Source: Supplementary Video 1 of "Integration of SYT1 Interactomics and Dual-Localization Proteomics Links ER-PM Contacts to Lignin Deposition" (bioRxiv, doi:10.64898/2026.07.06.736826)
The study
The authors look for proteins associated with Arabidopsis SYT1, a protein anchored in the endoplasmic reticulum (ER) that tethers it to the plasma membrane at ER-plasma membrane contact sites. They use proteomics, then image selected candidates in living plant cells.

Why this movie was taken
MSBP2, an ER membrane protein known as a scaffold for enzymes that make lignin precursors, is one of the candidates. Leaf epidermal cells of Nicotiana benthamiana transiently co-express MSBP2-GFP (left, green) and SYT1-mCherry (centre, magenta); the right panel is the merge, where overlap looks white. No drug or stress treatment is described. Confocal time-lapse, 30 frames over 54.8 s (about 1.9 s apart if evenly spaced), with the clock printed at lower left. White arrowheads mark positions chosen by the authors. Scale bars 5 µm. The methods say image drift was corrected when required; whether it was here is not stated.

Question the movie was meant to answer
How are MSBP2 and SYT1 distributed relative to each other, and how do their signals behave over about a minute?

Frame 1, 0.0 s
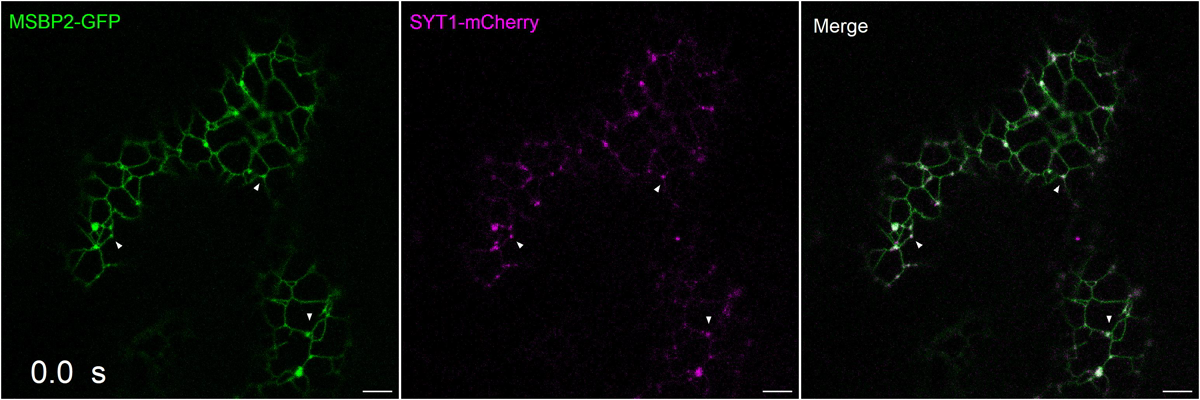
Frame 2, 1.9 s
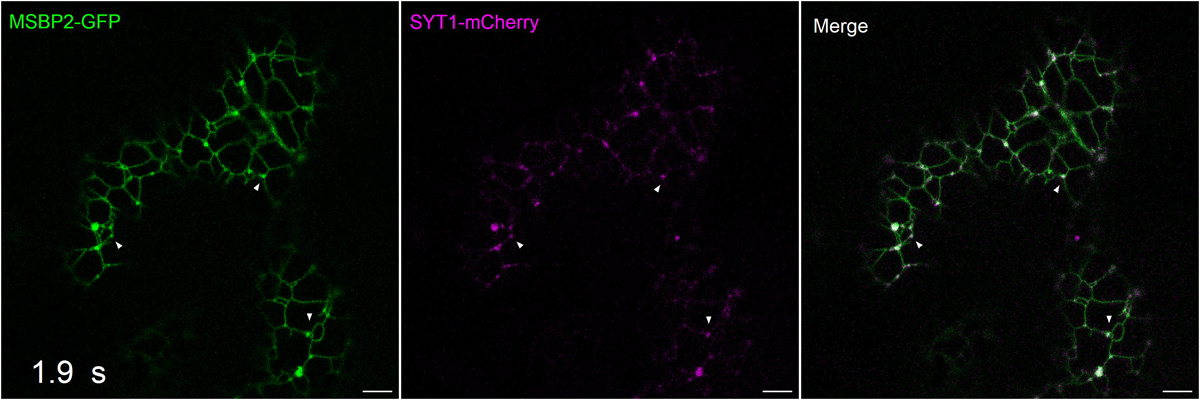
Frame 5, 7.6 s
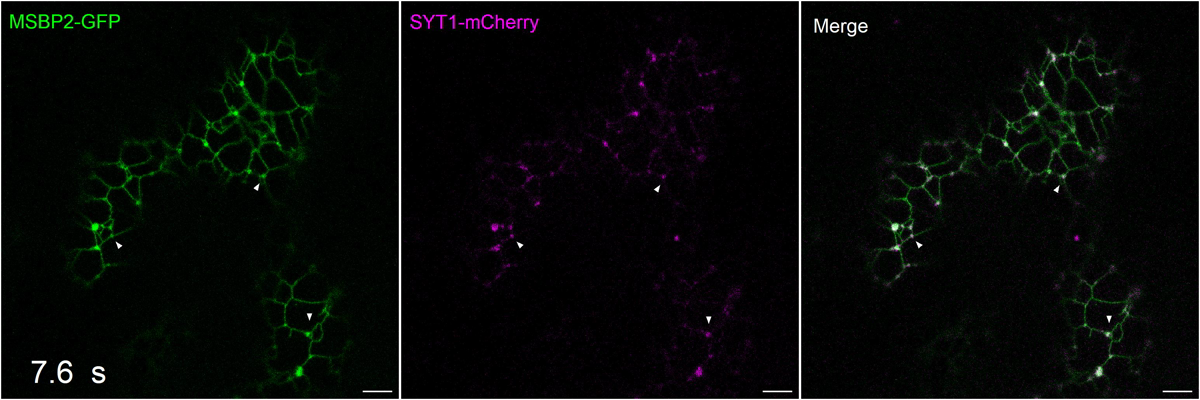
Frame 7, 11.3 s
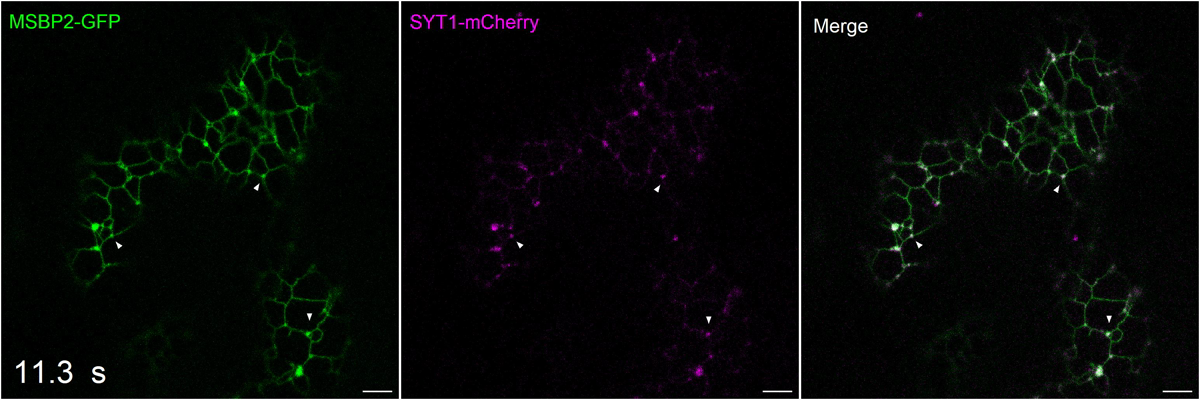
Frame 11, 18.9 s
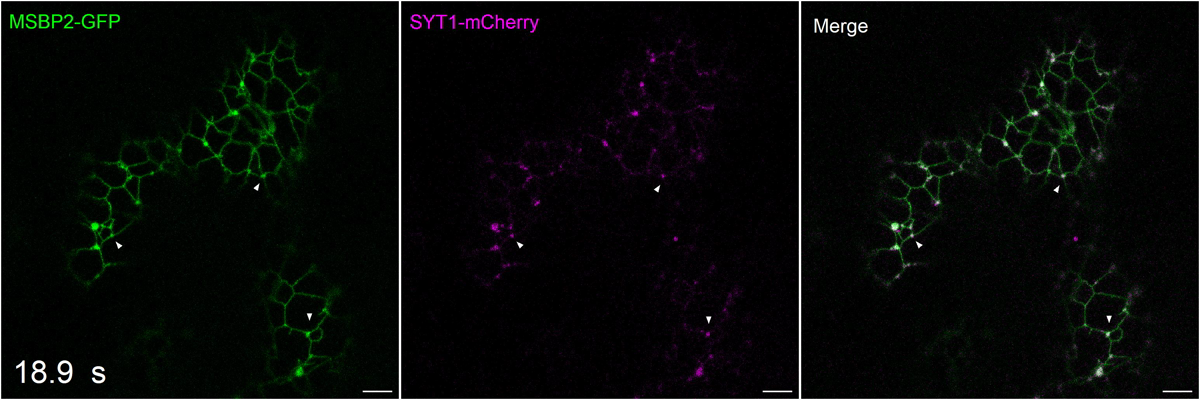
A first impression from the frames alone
An ER link lost at the start appears to be rebuilt about 34 s later between the same two fixed sites. At 0.0 s a curved MSBP2 tubule closes the polygon between these places, and by 1.9 s it is gone, leaving stubs. A tubule from the arrowed spot then projects and swings, a side branch appears at 26.5 s, and by 35.9-37.8 s a strand again runs to the same corner junction and stays to the end. The notes describe the loss and the later strand separately and do not connect them. If real, stable SYT1 sites could give the network a topological memory, so that edges are transient but the vertices guide their re-formation. This is one case, and limited geometry in a thin cortex could bring the link back by chance.

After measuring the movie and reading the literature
Plant ER strand breaks, then a neighbour reconnects
In one leaf cell a single ER strand disappears within 2 s and a link between roughly the same places is back by 28 s, but only one of its two ends carries a SYT1 spot, other strands help rebuild it, and links elsewhere in the movie return with or without SYT1 at their ends.

What cannot be tested here comes first: there is one movie, one focal plane, no syt1 mutant and no cytoskeletal label, so neither the cause of the event nor a full break can be proven.

Plant cortical ER is a mesh of tubules in which some junctions stay put while strands between them grow, slide and vanish. The first reader proposed that one strand was rebuilt between the same two fixed SYT1 sites about 34 s after its loss, a topological memory.

The event is real in the image, once. In frame 1 a curved MSBP2 tubule joins the left column to the right-hand corner; by 1.9 s two stubs remain. The weakest point of the route drops from 14 to 3-7 for frames 2-15, then stays at 18 or more from 28.3 s. But 3-7 is well above empty background, at most 0.6, so the strand may partly have left focus.

Two parts of the description fail. From 3.8 s another tubule grows from the arrowed spot toward the same corner, a column branch meets it at about 26.5 s, and the Y becomes one straight strand at 35.9 s. I infer fusion and sliding, which are standard. And only 1 of 2 ends is a SYT1 site: 72 units at the corner, 10-13 at the column, below the network median. The corner focus moves 3.0 px, the most of 18 foci.

Across the field, 41 of 93 pairs that lost a link regained it: 15/36 with no SYT1-rich end, 21/48 with one, 5/9 with two, with no significant difference. Against my first reading, a time-matched test shows lost pairs return more than never-linked pairs join: 5.8, 9.6 and 1.0 expected for those groups. Links therefore do tend to return, including without SYT1; adjacency or flicker could explain this. Under a strict gap rule the excess sits in one-rich pairs, 9/16 against 2/10 for poor pairs, yet 0/3 with two rich ends. Pairs overlap, so this is a hint at most.

The paper uses the movie only to state that foci are immobile; the text passages and Figs 4-6 do not treat link dynamics. Remodelling around fixed nodes and SYT1-dependent network stability are published. Verdict: one partly confirmed case of ordinary remodelling; SYT1-guided memory is not supported, though a weak effect is not excluded.

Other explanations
1. The first strand mainly left focus and came back: about 40% as a contributor, 15% as the whole story. For: gap signal 2.8-7.3 versus at most 0.6 in empty background; haze along its course. Against: bright signal lost in one interval, and the link is visibly assembled from other strands. Needed test, a z-stack, is unavailable.
2. SYT1 sites guide re-formation: about 7%. For: corner and arrowed spot are SYT1-rich; 9/16 one-rich pairs return versus 2/10 poor under the strict gap rule. Against: column end SYT1-poor; 0/3 both-rich; excess return also without SYT1; no significant difference in the main counts.
3. Return governed by adjacency or an unlabelled cytoskeletal track, independent of SYT1: compatible with the excess in all classes and with the main reading; a track alone about 10%. Not testable.
4. Drift, bleaching, splicing: rejected.

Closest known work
Nearest: PMC7094074 (opened, passages): plant ER remodels rapidly 'around a number of fixed nodes', with stable nodes and tubule elongation shown in tobacco leaf epidermis. Same behaviour; no SYT1 label and no return count in the passages read.
PMC4033215 (opened, passages): tubules grow, shrink and slide laterally to form junctions; persistent anchor sites proposed.
PMC5100027 (opened, passages): syt1 null has 70.57% fewer three-way junctions; nearest SYT1 result, about network stability, not return of particular links.
PMC6395764 (opened, passages): persistency mapping; contact sites as fixed anchors.
Search result only, not opened: PMC8355327.
Left as new: only the uncontrolled count that lost links return more often than never-linked pairs join, not shown to depend on SYT1. Searches showed no matching title or abstract opening.

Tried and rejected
Drift, duplicated frames, bleaching: rejected.
Withdrawn from my first version: 'pairs never linked join at similar rates' (27/65, 40/84, 8/20) was not time-matched. Matched, lost pairs return 2-5 times more than expected. Also withdrawn: 'background-like' signal in the gap.
Thinned to pairs at least 12 px apart (16/8): 5/16, 13/25, 5/8 for 0, 1, 2 rich ends; the rise with SYT1 is not significant evidence on these counts and was not formally tested. At 13/7: 6/15, 13/25, 2/7; at 20/8: 3/15, 7/21, 3/7.
SYT1 cut-off varied (25, 35, 60): excess return appears in poor and rich classes under the standard rule; the strictest rules leave few pairs (e.g. cut 60, 20/6, gap at least 5: 6/21 with 2.4 expected and 5/8 with 1.1 expected).
Raw 8/15 both-rich returns: 4 came from one flickering pair, so only the first loss per pair was then used.
Positive control is imperfect: the automatic corridor missed the curved frame-1 arc for the nearest column vertex (3 in frame 1), and the 14.4 in frame 1 lies below the 16 threshold. The event itself was measured with a wider polygon.
Pull on the corner by the new link: seen once, post hoc, untested.

